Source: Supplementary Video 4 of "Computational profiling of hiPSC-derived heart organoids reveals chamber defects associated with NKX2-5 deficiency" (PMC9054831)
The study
The authors grow three-dimensional heart organoids from human induced pluripotent stem cells with two protocols, one aimed at ventricular lineage (RA-, no retinoic acid) and one at atrial lineage (RA+, 1 µM retinoic acid added from day 4 to day 7). They compare control organoids with organoids carrying changes in the cardiac transcription factor gene NKX2-5.

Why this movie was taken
It is one of a set recording mutant organoids under each protocol. This one shows RA+ organoids from PM28, a clone of the WTC line edited by CRISPR/Cas9 to carry NKX2-5 c.673C>A, a variant associated with Ebstein's anomaly. The supplement gives differentiation day 15; the main text cites these videos for day 30, so the age is slightly unsure. Single greyscale transmitted-light view, no fluorescent marker shown; the large dark bodies are organoids. Methods state 50 ms between frames for such recordings; 200 frames would be about 10 s. No clock or scale bar is visible.

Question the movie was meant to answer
Do organoids with this variant, made with the atrial protocol, show any contractile activity, and if so, of what kind?

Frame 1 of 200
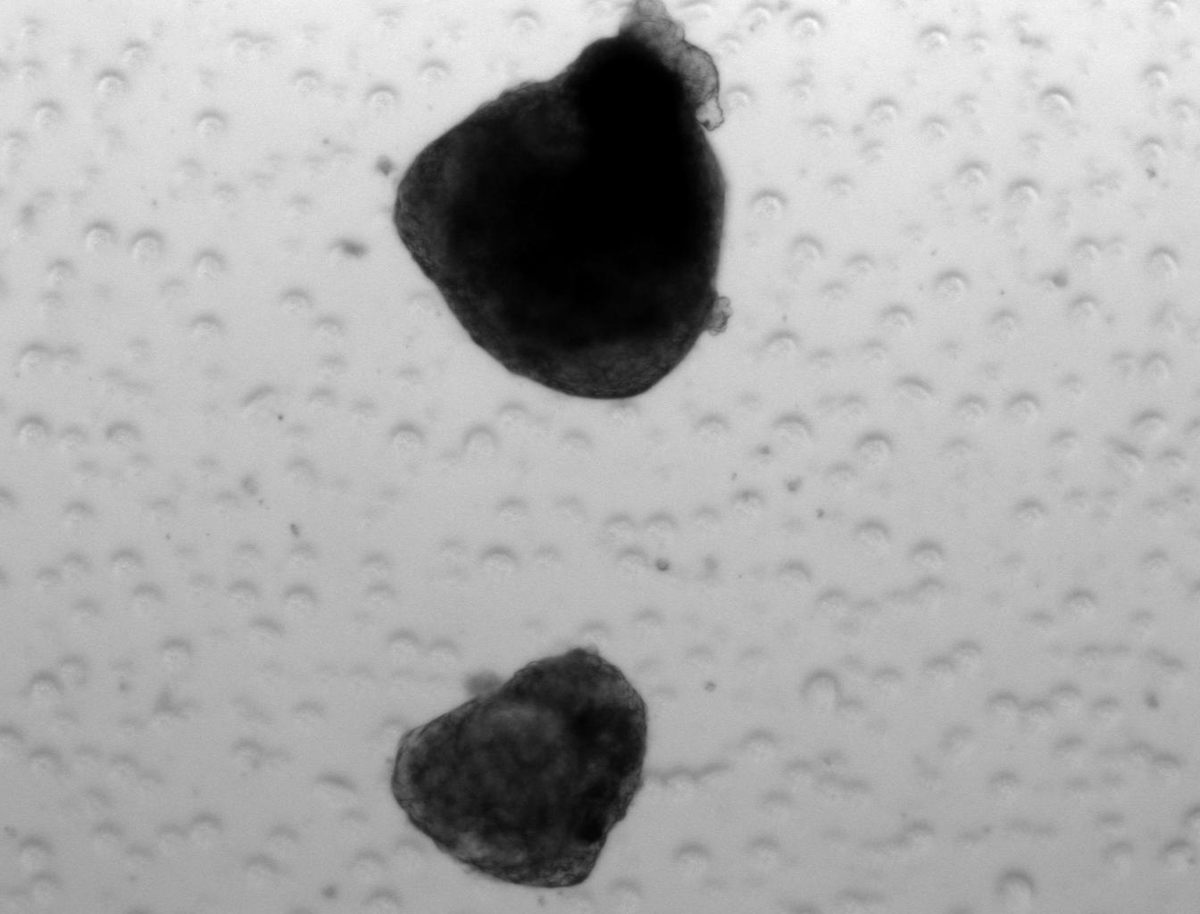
These two free-lying organoids are compact, multicellular tissues grown from human iPS cells that carry the NKX2-5 variant, after retinoic acid was used to steer cardiac mesoderm toward an atrial fate. In a working heart organoid, pacemaker-like cells fire spontaneously and gap junctions carry the action potential from cell to cell. Calcium entering through L-type channels then triggers release from the sarcoplasmic reticulum, so that sarcomeres shorten together and the tissue rim pulls inward, then relaxes. NKX2-5 helps switch on genes for contraction and conduction and restrains pacemaker identity in working myocardium, so the variant could alter whether the tissue beats, how fast, or how well its cells are coupled. The movie tests this through movement alone, since no marker reports cell identity, voltage or calcium.

At this moment both tissues are intact, with smooth, continuous borders. The larger is so thick that its core blocks the light, leaving only a thinner rim readable; the smaller transmits more light and contains a paler rounded region, possibly a cavity or simply thinner tissue. Thin, translucent outgrowths cling to the larger one, perhaps fluid-filled epithelial-like vesicles or loosely attached cells. One still cannot distinguish rest from contraction, so beating remains undetermined.

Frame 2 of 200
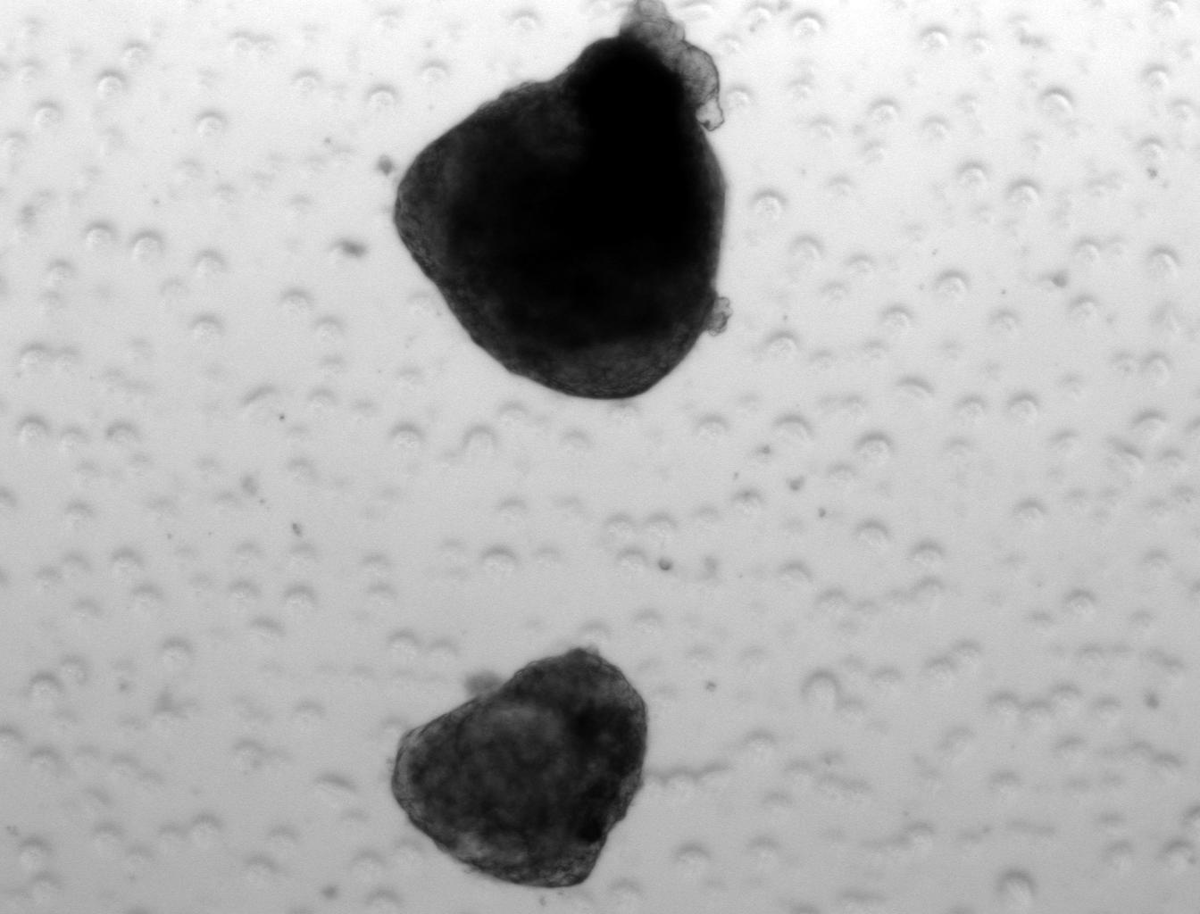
Neither organoid visibly contracts or relaxes over this single step, about 50 ms at the stated frame rate. The rim of the larger tissue, its thin outgrowths and the outline and internal texture of the smaller one all keep their shape and position. The slight overall brightening also affects the empty background, so it is a change in illumination rather than tissue thinning.

This says little yet about the variant. In other iPS-derived heart tissues, a contraction and its relaxation typically last a few hundred milliseconds, and quiet intervals between beats can last a second or more. The cardiomyocytes could therefore be between beats, at a turning point where motion is briefly slow, or not beating at all. Weak shortening hidden within the opaque core of the larger organoid is also possible.

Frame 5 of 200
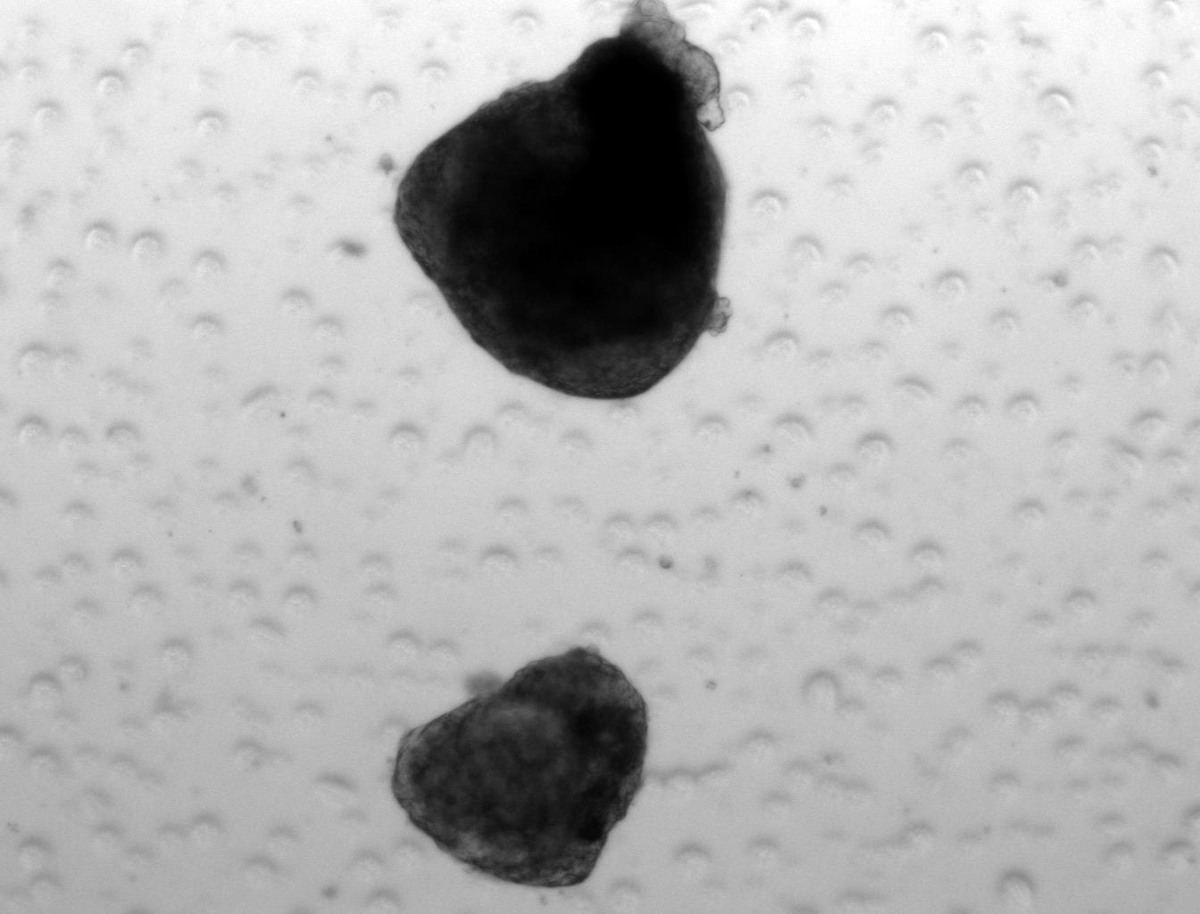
Neither organoid visibly contracts or relaxes over these roughly 150 ms. The thinner rim of the larger tissue, where inward pulling should be easiest to read, keeps its contour, and its outgrowths are not tugged. The smaller organoid also keeps its outline and internal texture.

This weakens one earlier explanation, that the first step happened to catch a brief turning point of a beat, because in other iPS-derived cardiac tissues shortening or relaxation usually becomes visible within 100 to 200 ms. If these cardiomyocytes are beating, they are more likely in the quiet interval, with calcium low and sarcomeres relaxed while pacemaker-like cells drift toward threshold. Absent beating, or shortening too weak or local to move the surface, fits equally well. About 0.2 s of a recording lasting some 10 s cannot separate these, so no effect can yet be assigned to the NKX2-5 variant.

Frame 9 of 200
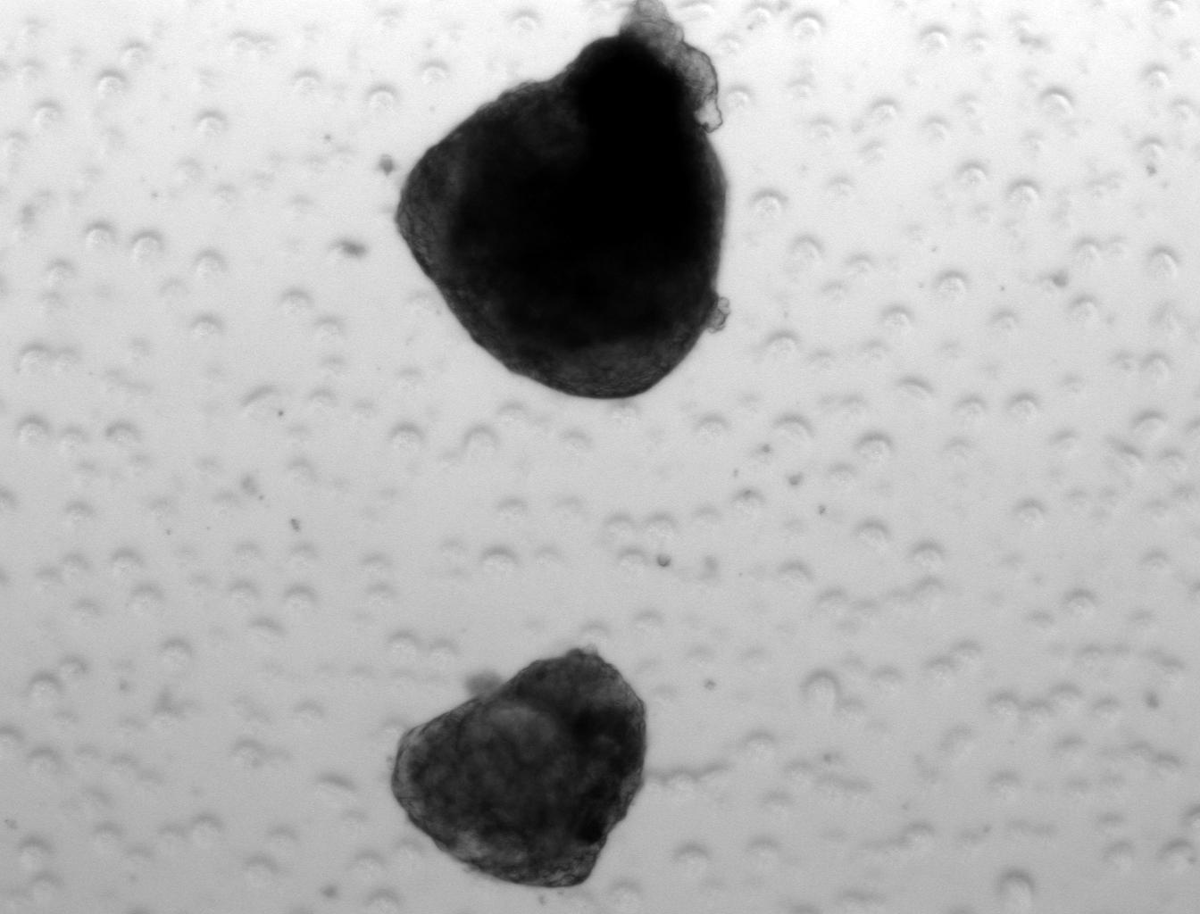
Both organoids are contracting. In the larger one, motion starts on the outgrowth side: about 50 ms before this frame the translucent outgrowths jerk toward the body and the flank beneath them shifts. The tapered end, opposite the outgrowths, then draws inward by about 1% of the tissue's length in little more than one step, so its shoulder flattens and its texture is reshaped, while the bottom rim barely moves. This order suggests that excitation spreads from the outgrowth side toward the tapered end, although a mechanical tug could contribute.

In the smaller organoid, the dense tissue beside the paler rounded region is pulled inward in the same step, and the opposite border is drawn slightly toward it. Fixed marks on the dish stay in place, so a stage shift is unlikely. A sudden onset after rest fits an action potential and calcium release switching on sarcomere shortening, and favours the earlier idea of a quiet interval over absent beating. Repeats are still needed to show rhythm.

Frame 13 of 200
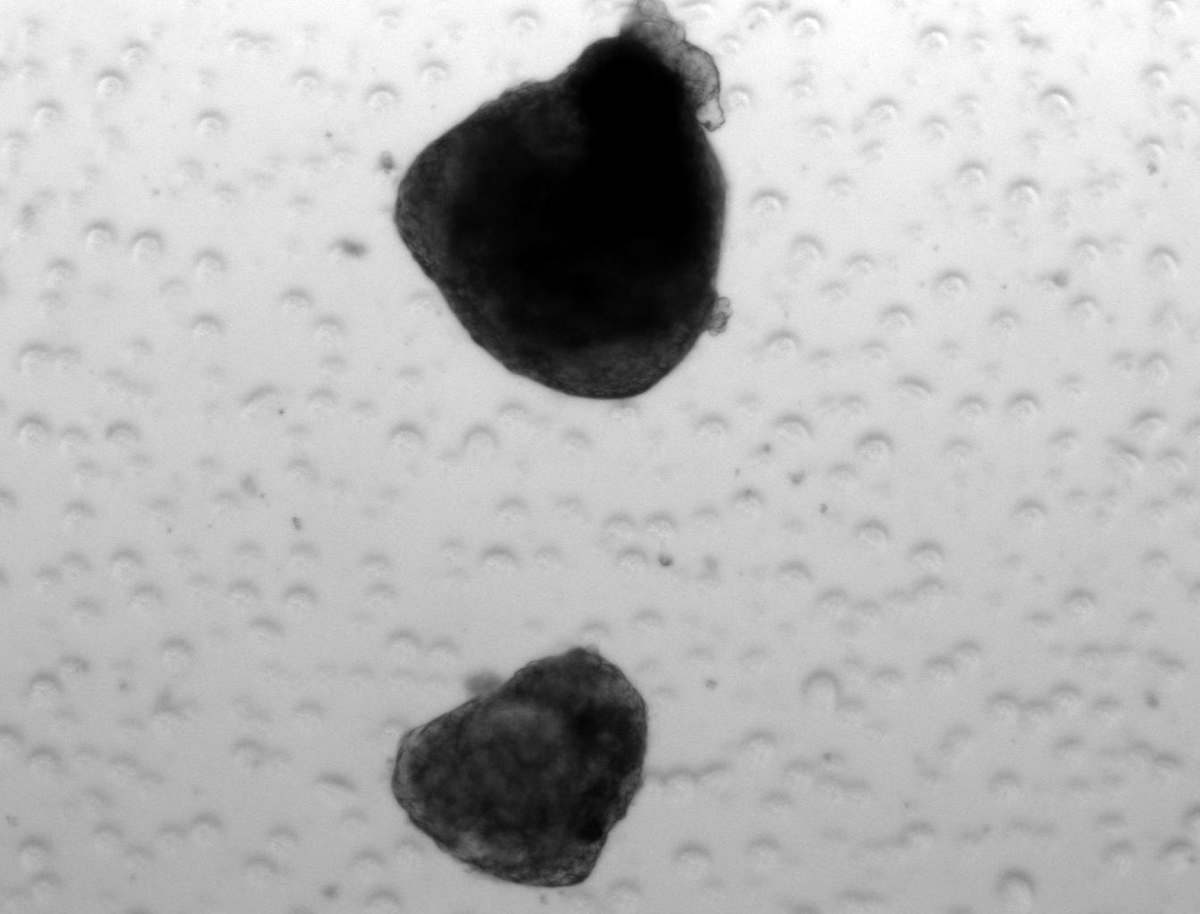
Both organoids have contracted and already relaxed. The larger one's tapered end stays drawn in for about one more step after the previous frame, then refills within roughly 100 ms and is close to its resting contour now. The outgrowths slide back out as the body lets go. Shortening and return take similar times at this frame rate, about 200 ms in all. That fits quick calcium release followed by prompt removal, mainly by SERCA pumping it back into the sarcoplasmic reticulum, while stretched tissue recoils as cross-bridges detach.

In the smaller organoid, the dense patch beside the paler region moves back outward over the same steps, so it twitched too. These separate tissues share no gap junctions, so the near-simultaneous beat could be coincidence; a shared jolt is unlikely because each reshapes locally and fixed marks on the dish hold still. Loose particles sway slightly, but that would not bend one end of a tissue inward and release it. One brief twitch establishes neither rhythm nor atrial identity, because twitch length alone cannot identify the cell type.

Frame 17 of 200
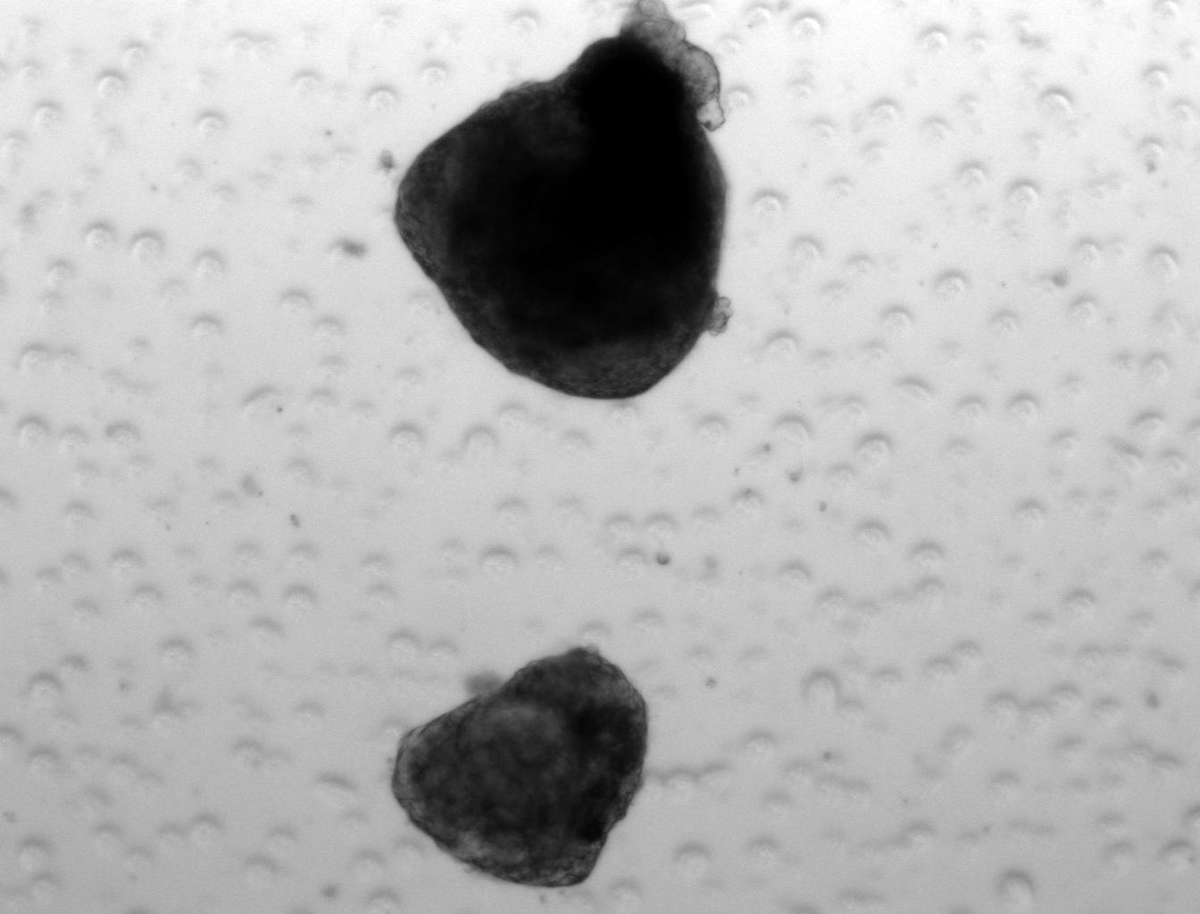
Both organoids rest for these 200 ms. The larger one's tapered end keeps its refilled contour, and its lower rim and outgrowths hold position. By the stated frame rate its twitch lasted only about 200 ms, so calcium was probably cleared quickly enough for cross-bridges to detach and for the tissue's elasticity to restore its resting shape.

The smaller organoid also holds the shape it regained after its own twitch. Loose particles between the two tissues keep drifting and swaying while both borders stay put, so weak flow in the medium alone does not visibly deform these organoids, which favours active contraction as the cause of the earlier movement. If pacemaker-like cells drive it, they should now be depolarising toward another beat in each tissue. Only a repeat would show rhythm.

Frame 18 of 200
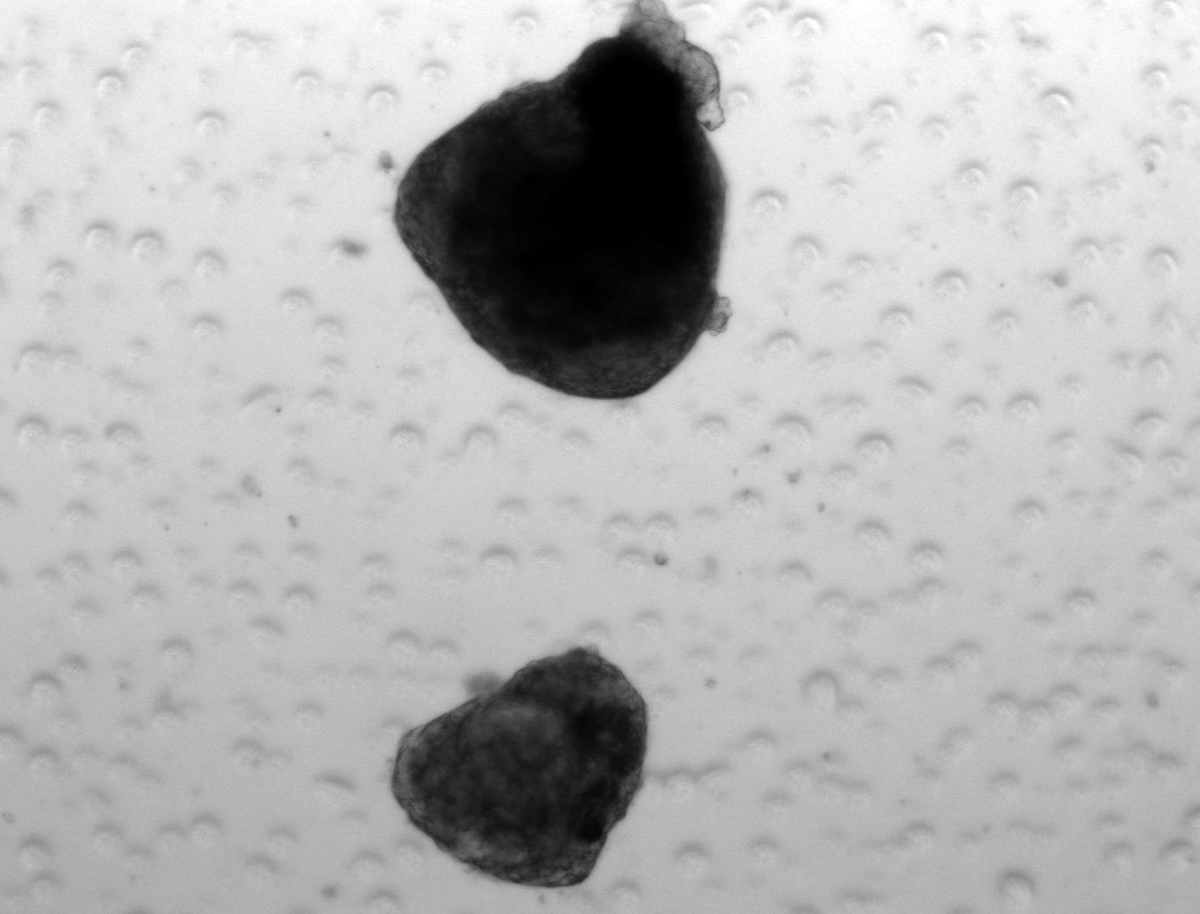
Both organoids stay at rest over this further step of about 50 ms. In the larger one, the tapered end keeps its refilled contour and neither the lower rim nor the outgrowths are pulled. In the smaller one, the border and the dense patch beside the paler region hold still.

The pause supports the view that relaxation was complete, with cytosolic calcium probably low and few cross-bridges attached. Any pacemaker-like depolarisation toward the next beat would be invisible here, because voltage can change without sarcomeres shortening. Loose particles between the tissues continue to drift while both borders stay still, so gentle flow still does not mimic a contraction. One twitch in each tissue, followed by about 0.4 s of rest, fits either the quiet phase of a regular beat or an isolated event, and says nothing yet about the variant's effect.

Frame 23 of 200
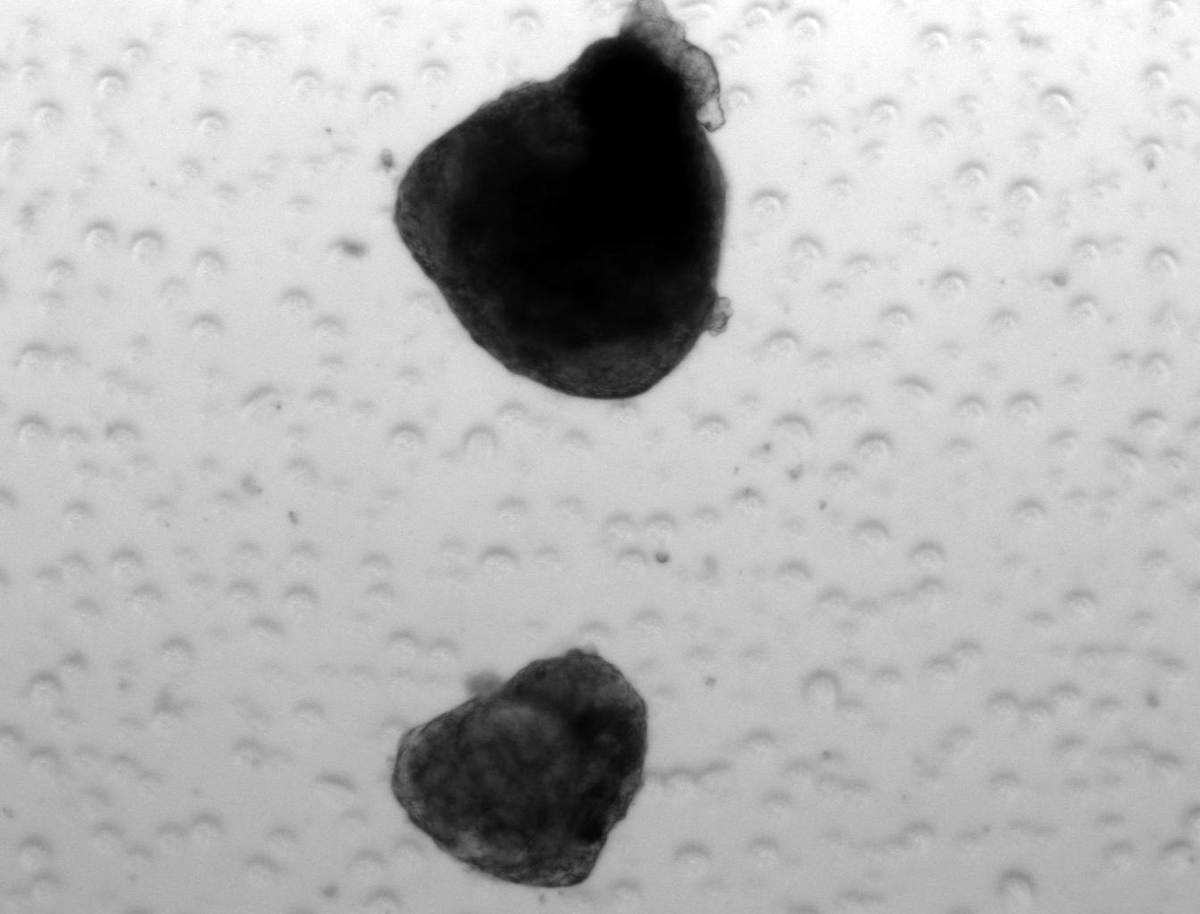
The smaller organoid beats a second time, alone, and is already relaxing. About 50 ms before this frame its dense patch beside the paler rounded region is pulled inward again, dragging the nearby upper tip and slightly drawing in the opposite border. It is partly released now. The same tissue moves the same way as before, about 0.65 s after the first twitch, which fits repeated firing of pacemaker-like cells rather than an isolated event. Movement strongest in one part suggests that muscle is concentrated there and tugs on softer or less contractile tissue.

The larger organoid's tapered end and lower rim keep their resting contour about 0.7 s after its own twitch began. The two tissues therefore keep separate time, as expected without shared gap junctions, and a common jolt of the dish cannot explain both. Loose particles still drift, but drift does not produce a brief, local, repeated deformation.

